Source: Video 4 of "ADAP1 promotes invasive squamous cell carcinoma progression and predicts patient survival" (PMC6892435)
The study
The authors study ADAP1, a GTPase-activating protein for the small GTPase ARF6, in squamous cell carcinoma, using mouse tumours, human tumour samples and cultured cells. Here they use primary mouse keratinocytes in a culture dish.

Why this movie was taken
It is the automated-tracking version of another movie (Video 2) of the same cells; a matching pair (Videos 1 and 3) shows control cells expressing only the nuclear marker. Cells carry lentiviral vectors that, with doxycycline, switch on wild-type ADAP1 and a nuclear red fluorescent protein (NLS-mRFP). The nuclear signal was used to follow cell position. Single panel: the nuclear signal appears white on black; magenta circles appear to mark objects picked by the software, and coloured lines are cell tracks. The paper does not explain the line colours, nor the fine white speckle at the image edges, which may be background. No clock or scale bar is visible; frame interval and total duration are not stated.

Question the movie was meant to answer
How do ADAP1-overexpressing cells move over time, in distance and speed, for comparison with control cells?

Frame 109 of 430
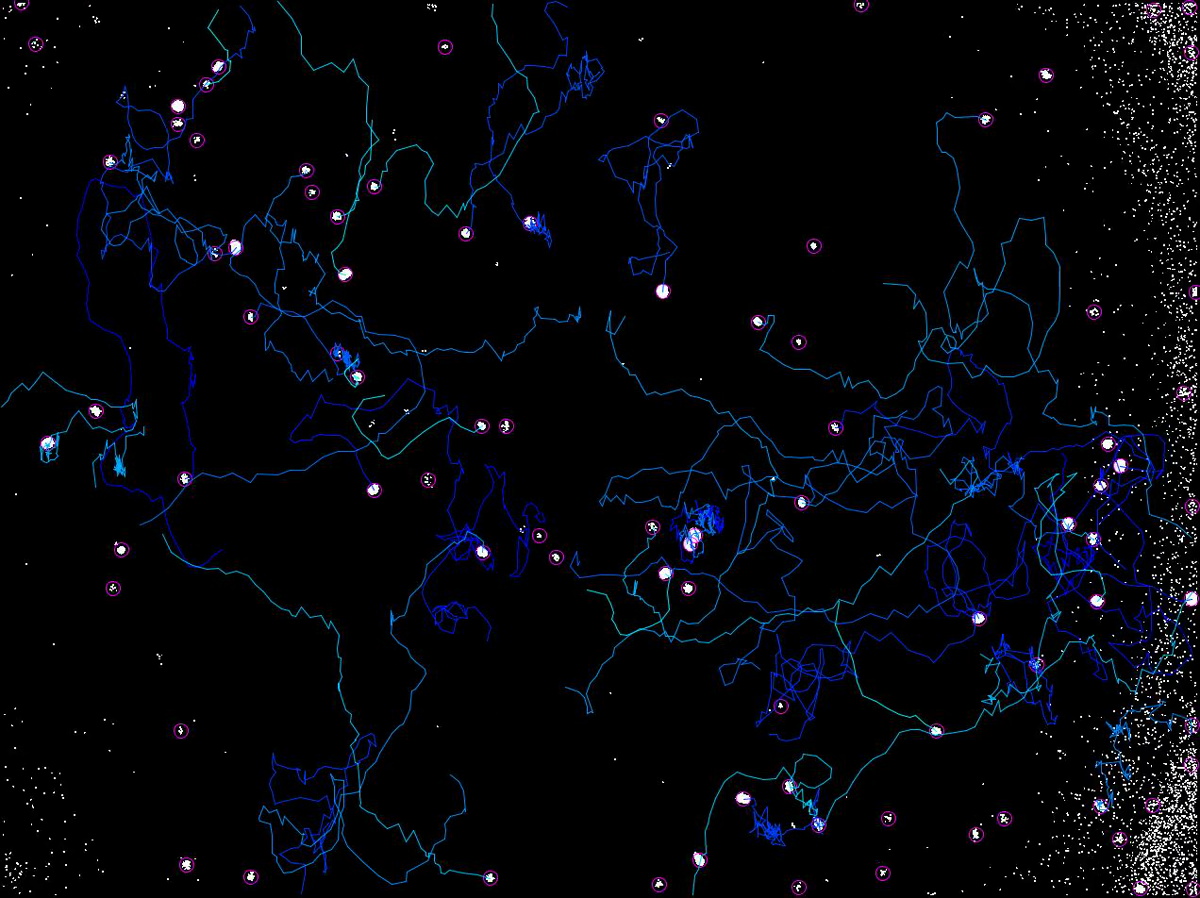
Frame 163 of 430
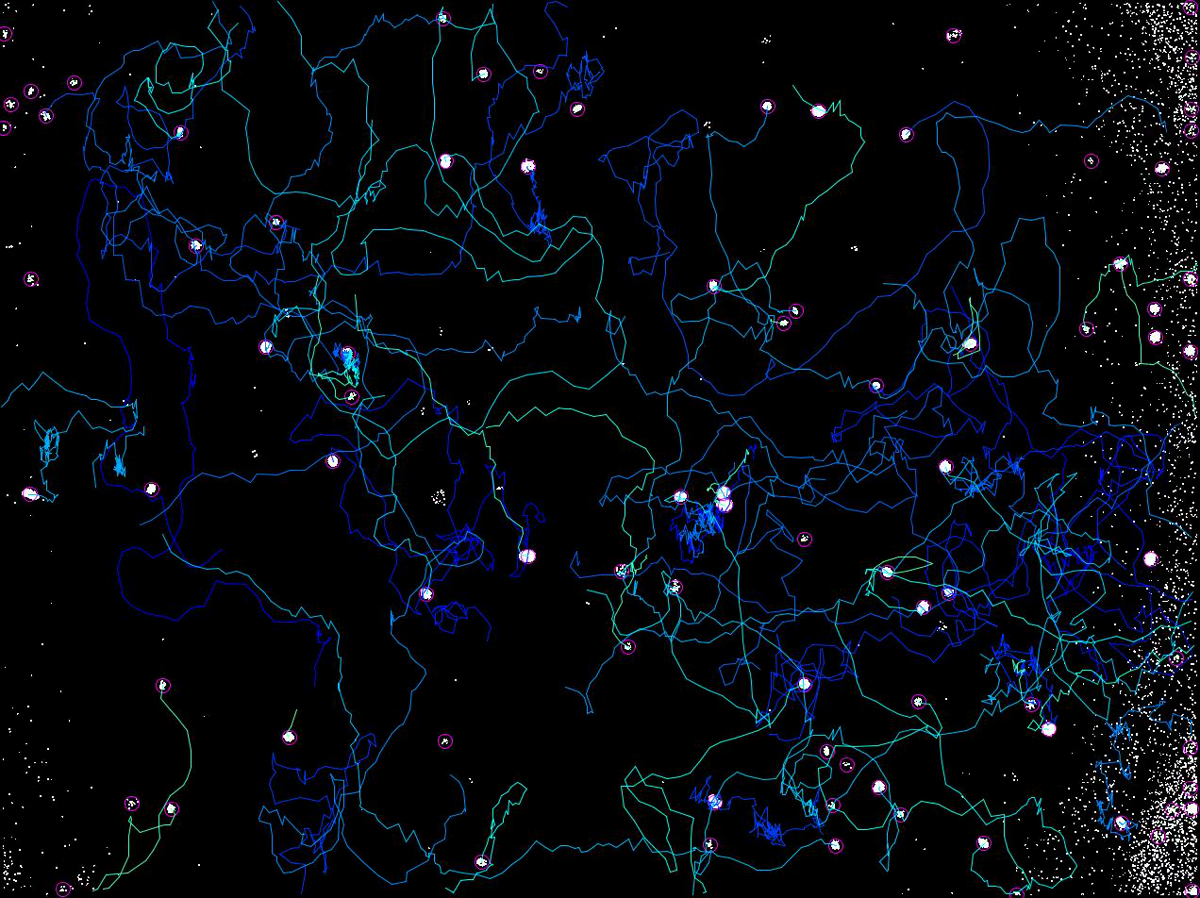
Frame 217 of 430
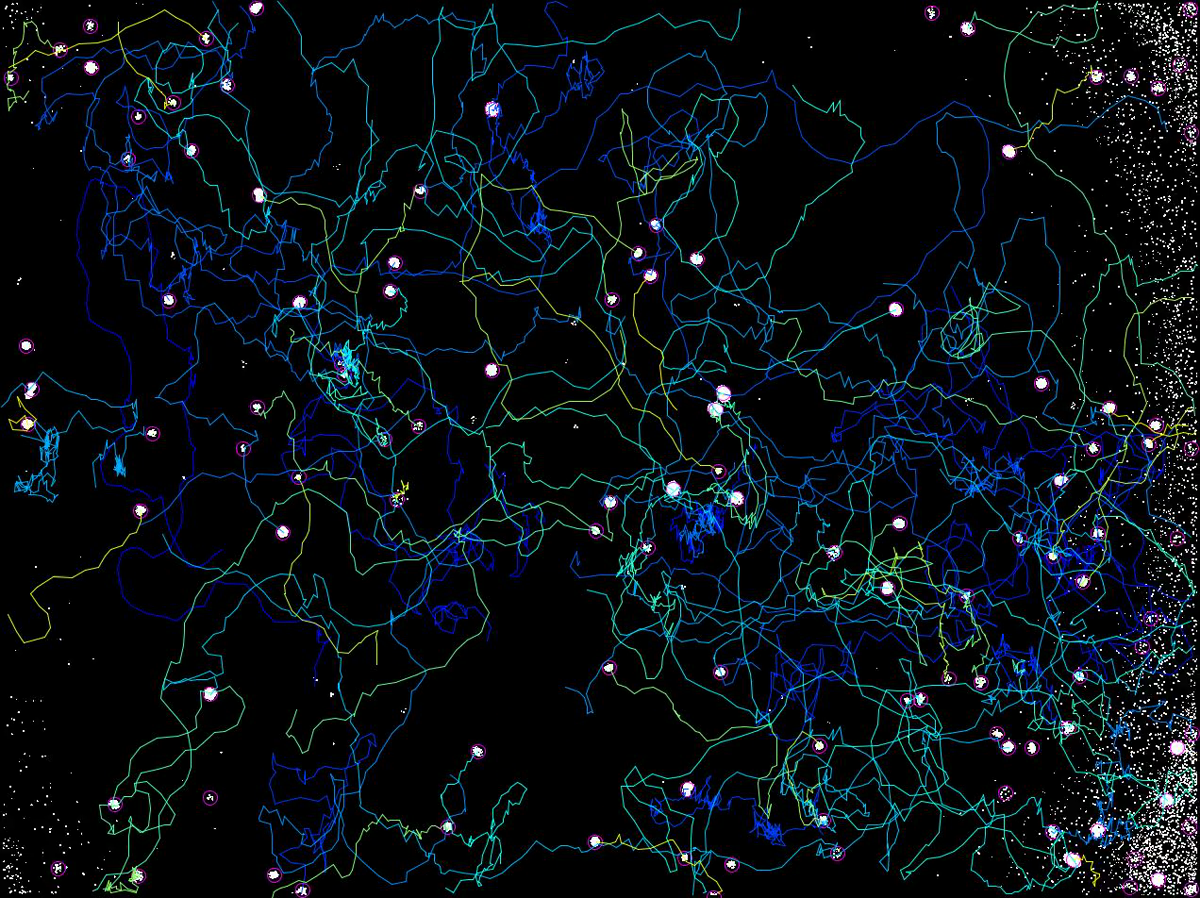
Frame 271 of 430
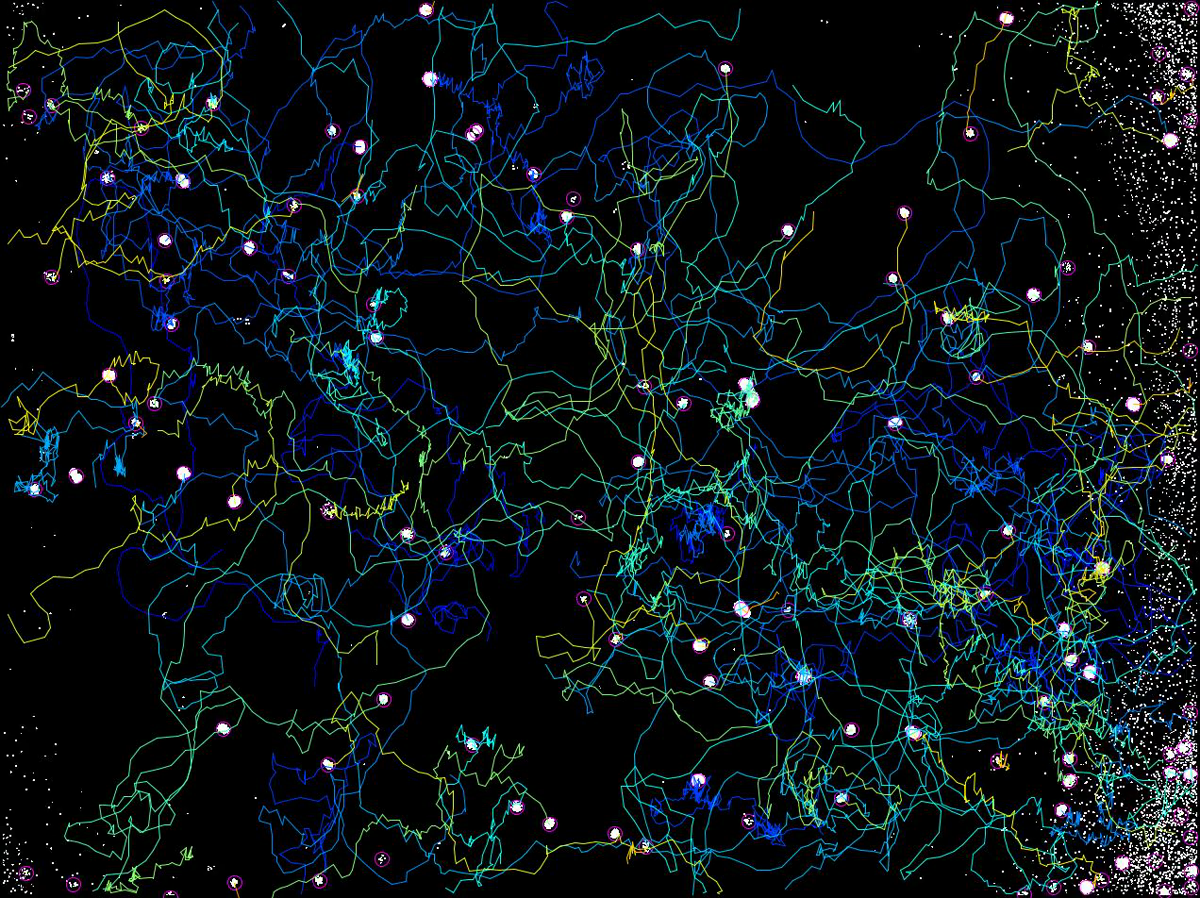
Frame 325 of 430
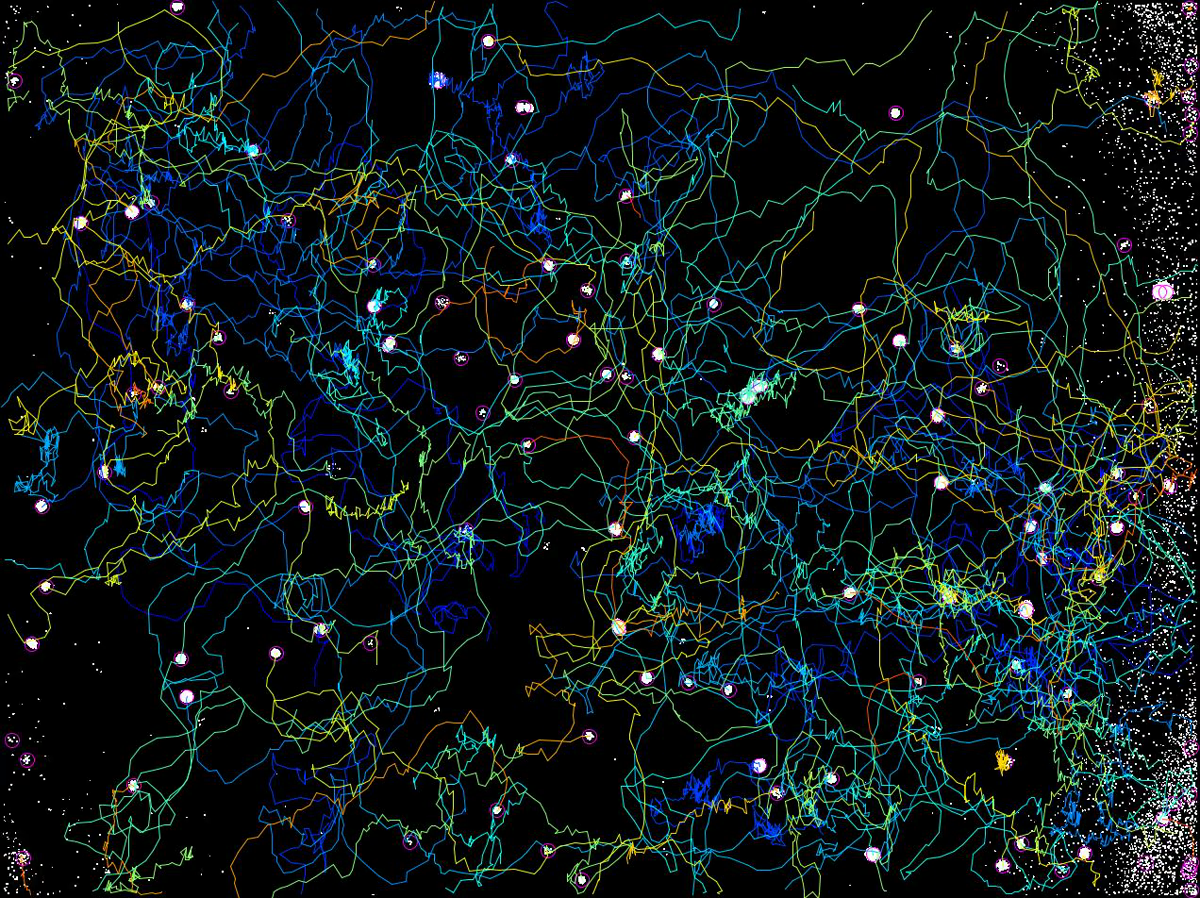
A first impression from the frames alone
A binucleate keratinocyte keeps running as a unit while a vacuole-like compartment swells and pushes its nuclei round its rim. Seen: two adjacent nuclei dwell, run upward around frames 127-145 and 181-199, swing sideways and back around 282-325, run downward around 343-361, then drift sideways to 430. They change from side by side to stacked to oblique but never part for long. Seen in the paired phase-contrast view (earlier notes): a compartment grows from about 20 µm at frame 217 to about 90 µm at frame 430, and the nuclei move round it. Inference: some of the nuclear track is displacement inside the cell, yet the late run carries compartment and nuclei together, so a cell distended by a compartment several nuclei wide can still build one dominant front. ARF6 acts in endosome and macropinosome traffic in other cells, so a link to ADAP1 is conceivable. Similar vacuolated cells in the control movie weaken that link.

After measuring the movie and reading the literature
Paired nuclei circle a giant growing vacuole
In one skin cell with two nuclei, a fluid-looking bubble grows to nearly 90 micrometres while the cell keeps crawling, and the nuclei travel as a pair most of the way round it in one direction; since the pair was already turning before the bubble was large, the bubble may not be what drives them round.

This is one cell. No membrane marker, fluid tracer or GAP-dead movie exists here, and I did not track the cell outline, so cause and mechanism are untested.

What the first reader saw is there. In the phase-contrast twin movie a keratinocyte with two touching nuclei lies near the centre from the first frame; one outline surrounds both and they never part in 36 hours. Vesicles appear beside the nuclei by frame 78, and one lumen dominates by frames 198-218. It widens from 16 µm at frame 197 to 87 µm at the end. Granular cytoplasm and small vacuoles then ring it, so it is probably inside the cell. Small chambers gave way to one lumen in 3 of 3 cells followed in this movie.

The nuclear track mixes two motions. During frames 282-325 the nuclei hardly travel, yet they shift 52 µm sideways relative to the compartment. During 343-361 compartment and nuclei travel down together, 78 and 97 µm, past static debris: the distended cell still crawls.

'Pushes its nuclei round' is doubtful. The pair swept 295° round the lumen in one sense, then stopped near frame 380. But the line joining the nuclei had already turned about 400° the same way during frames 1-145, before any large lumen. Half-hour growth and rotation were not detectably correlated, in only about 30 bins. Against my reading: the early turning reversed for two hours, it was slow in the first 60 frames, vesicles were present for most of the fast phase, and rotation ended as growth slowed. Also, neither of two other vacuolated cells showed a clear circuit by eye. I infer that the lumen flattens and displaces the nuclei while an earlier rotation carries them round. The arrest coincides with a neighbour indenting the lumen, so internal jamming is not shown.

An ADAP1 link is untested. Control cells also form vacuoles, so added ADAP1 is not required for vacuolation; no attached control cell I examined reached this size, so an effect on size remains open.

Fig 2, the review history and the keyword passages of the paper do not report it. The nearest opened paper describes giant unilocular vacuoles in MCF-10A cells, which need detachment and actin disruption. What is left as new is an attached, crawling cell with such a vacuole and a nuclear circuit round it, in one cell.

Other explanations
(1) Swelling drives the orbit. For: nuclei touch the rim, the orbit is steadiest with the lumen, and growth and orbit both slow late. Against: earlier same-sense turning and no detected correlation. 25%. Outward displacement and flattening of nuclei by the lumen is likely in any case.
(2) Two cells, or a gap or neighbour. For: no membrane marker. Against: one outline, the pair never parts in 36 h, cytoplasm and small vacuoles ring the lumen at frames 390-431. 5-8%.
(3) ADAP1/ARF6 traffic effect. For: no attached control cell examined formed so large a lumen; in one control giant cell the vesicle cluster at frames 240-300 was gone at 360 and a ringed vacuole was present at 431. Against: control cells do vacuolate, including a rounded cell vacuolated from frame 1 and giant cells with lobed nuclei. About 15% for an effect on size or growth; not testable here.
(4) Jitter makes the late run. Against: 13 µm summed shift versus 93 µm, static debris. 2%. Earlier runs were not corrected frame by frame.
(5) Early methuosis or senescence. For: peripheral vacuoles and halted rotation late. Against: no rupture by frame 431. Cannot tell.
(6) Arrest of rotation caused by a neighbour: a cell presses in and indents the lumen near frames 375-385 (aspect 1.44 at frame 380), exactly when rotation stops. As good as any internal cause.

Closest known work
Nearest opened: PMC11542918 (passages), giant unilocular vacuole in MCF-10A. Same: small vacuoles enlarge and merge into one giant vacuole on live imaging. Differs: needs detachment plus actin disruption; adherent cells did not form it, and re-attached cells broke it up, whereas this cell is attached and crawling. Left as new: an attached, crawling binucleate keratinocyte with such a vacuole, and the nuclear circuit round it, in one cell.
PMC4649843 (opened by keyword): senescent keratinocytes and autophagy; hits only in its references, so no usable comparison.
Not opened, abstracts only: PMC7948989 (LY6D, macropinocytosis vacuoles in senescent cells); PMC4329815 and PMC3118192 (methuosis); PMC4501290 (ARF6 and macropinocytosis).
Nuclear rotation in animal cells is established knowledge from memory; searches 37 and 39 gave no direct match.

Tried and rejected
First flood-fill failed, replaced in a check. First circle fit stopped before frame 290 and used a wrong scale from caption text (1.62 µm/px); with 1.42 it agrees. Linear volume growth (sphere, R² 0.97-0.98) is not claimed because height is unseen. Withdrawn from my first version: that the rotation outlasts vacuole growth (it stops while the lumen grows from 79 to 87 µm), that the lumen fills the cell body at arrest (not measured), and that rotation was simply faster before the lumen (true for frames 60-145, not 1-60). Not done: cell outline tracking, blind counts, rotation of control or other vacuolated cells.

